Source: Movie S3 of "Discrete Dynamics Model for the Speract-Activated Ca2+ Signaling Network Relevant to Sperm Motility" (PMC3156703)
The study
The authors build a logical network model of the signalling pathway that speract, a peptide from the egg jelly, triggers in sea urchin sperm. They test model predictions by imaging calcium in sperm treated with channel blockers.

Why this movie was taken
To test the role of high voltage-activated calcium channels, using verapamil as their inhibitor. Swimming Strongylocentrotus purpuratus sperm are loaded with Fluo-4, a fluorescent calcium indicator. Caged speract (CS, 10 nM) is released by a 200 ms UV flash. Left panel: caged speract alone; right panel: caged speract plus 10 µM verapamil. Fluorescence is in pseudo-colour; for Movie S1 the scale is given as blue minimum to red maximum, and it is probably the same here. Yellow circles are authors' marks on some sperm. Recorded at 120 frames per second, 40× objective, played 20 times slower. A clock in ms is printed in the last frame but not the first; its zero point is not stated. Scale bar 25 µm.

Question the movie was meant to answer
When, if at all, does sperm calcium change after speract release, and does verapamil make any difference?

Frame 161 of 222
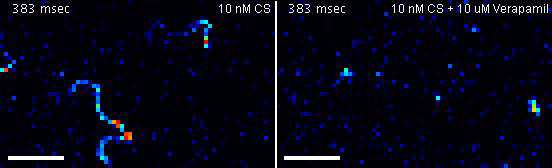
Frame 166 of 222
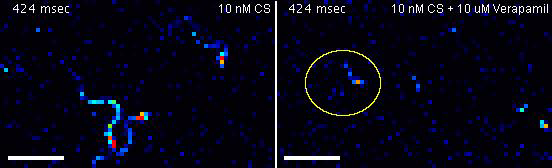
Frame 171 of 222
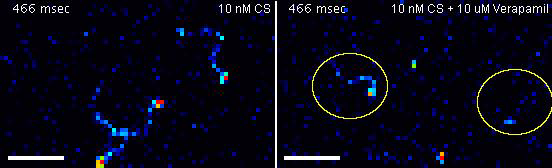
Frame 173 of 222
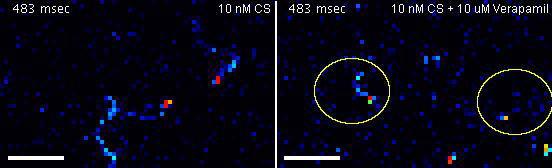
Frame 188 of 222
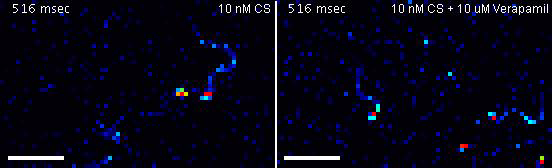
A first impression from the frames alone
Calcium may rise more slowly, not only later, in one verapamil-treated sperm. In the first drug-free sperm, head and flagellum go from resting to clearly lit between about 258 and 283 ms. In the first treated sperm a faint proximal trail appears near 399-424 ms, forms a hook at 466 ms, and only reaches a saturated head near 483 ms. That build-up takes roughly 80 ms. The second treated sperm rises faster, from fragments at 491 ms to a saturated head at 516 ms, so this rests on one cell. A slower rise would mean fewer open channels during the upstroke. A pure delay would point upstream, to cGMP, voltage or recovery from inactivation. The notes treat the effect mainly as delay.

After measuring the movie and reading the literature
One drug-treated sperm's calcium rises more slowly
In the verapamil movie, tail calcium climbs slowly in 1 of the 2 treated sperm measured; the other treated sperm rises at drug-free speed, so a slowing by the drug is not shown, only a later start in 2 of 2.

The test that would decide this claim, rise times in many sperm with and without verapamil, cannot be run here: the movie gives two measurable treated sperm, and the two agree only on a late start.

Speract makes sea urchin sperm take up calcium in a sudden flagellar surge, and the authors report that verapamil postpones the first one. The first reader asked whether it also climbs more slowly in one treated sperm.

After removing repeated frames I measured flagellar signal along the best path leaving each tracked head. The 10-90% rise was 80 and 34 ms in two drug-free sperm, 145 ms in the first treated sperm and 51 ms in the second. The first treated sperm stayed slowest, at 116-149 ms, under six settings. So the slow climb is in the pixels in 1 of 2 treated sperm. The contrast was overstated: the drug-free tail is faintly lit from about 233 ms and still brightening near 317 ms. The fair ratio is about 1.8, and the two intervals overlap slightly.

Several measurements speak against a drug effect on rise. The second treated sperm rises as fast as the controls. In the other movies, without verapamil, path rises were 76 ms or less, but lit-pixel growth in an untreated sperm took about 130-160 ms and an untreated head took 138 ms. Final tail brightness of the slow cell was not below that of one control.

What 2 of 2 treated cells share is a late start: 377 and 475 ms against 233 and 279 ms. That agrees with the paper's plot of about 345 against 500 ms.

Focus is not fully excluded. The slow tail is short and broken from 399 to 466 ms, although its head is not unusually blurred in that period and the stretch next to the head is slow too.

The mechanism is untested. Fewer open channels, slower depolarisation and slower alkalinisation would look alike in clipped pseudo-colour. My preferred account is individual variation added to the known delay (about 68%), ahead of partial block of influx in some cells (17%) and focus (15%).

The paper reports delay only; its model average climbs less steeply without the channel but cannot tell late from slow. The nearest paper I opened is the source itself. I found no published rise time under verapamil in the passages and searches made; a 2007 study on spike kinetics remains unread.

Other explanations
1. Verapamil reduces calcium influx during the upstroke in some cells (about 17%). For: V1's slow climb, with its head rising from about 350 ms. Against: V2 is not slow (1 of 2); V1's final tail amplitude (47) is not below that of C2 (34) or V2 (39), though below C1 (64). Slower depolarisation, slower alkalinisation or uneven speract release would look the same.

2. V1's tail moved gradually into focus (about 15%). For: fragmented tail at 399-466 ms. Against: head surround-to-head ratio 0.15-0.21 at 366-465 ms, inside the range of C1 (0.08-0.33); it does reach 0.25-0.28 after 498 ms. Six-frame means of the resting head stay at 221-316 from frame 110 to 145, with single-frame dips and spikes (129-497) and less certain tracking along the panel edge before frame 128. The 6-block path next to the head is slow too (117 ms). Tail tilt is not excluded.

3. Display scaling or saturation (minor). For: colours clip, no intensity scale in S3. Against: V1 and V2 share a panel yet differ almost threefold; capped and uncapped values agree.

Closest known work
Nearest opened: PMC3156703 (the source): same cells and drug, population delay of the first fluctuation. Left as new: only a slow flagellar rise in 1 of 2 treated sperm.
PMC7067495 (opened by keyword): spike-train model; lists verapamil citing the source paper; no verapamil rise time in the passages returned.
PMC5484689 (opened by keyword): network model in which CatSper outweighs HVA and LVA; no verapamil passage returned. It cites Wood et al. 2007 (Dev Biol), titled on regulation of flagellar Ca2+ spike kinetics, which was not found by search and not read; it may hold prior kinetic data.
PMC7093112 (opened by keyword): S. purpuratus calcium oscillator and chemotaxis; no verapamil passage returned.
PMC4146467 (search result only, not opened): niflumic acid changes period and amplitude.

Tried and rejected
Connected-component tail length was too noisy because gaps break the tail, and was replaced by the path measure. Head saturation time was rejected because one red block appears before the tail lights. The logistic fit to V1's head was not used. Automatic S1 tracks that merged or did not respond were dropped. A lasting dip or focus loss of V1's head before the rise was looked for and not found. Lit-pixel counts depend on a threshold and on focus, but are reported because they go against V1 being exceptional.

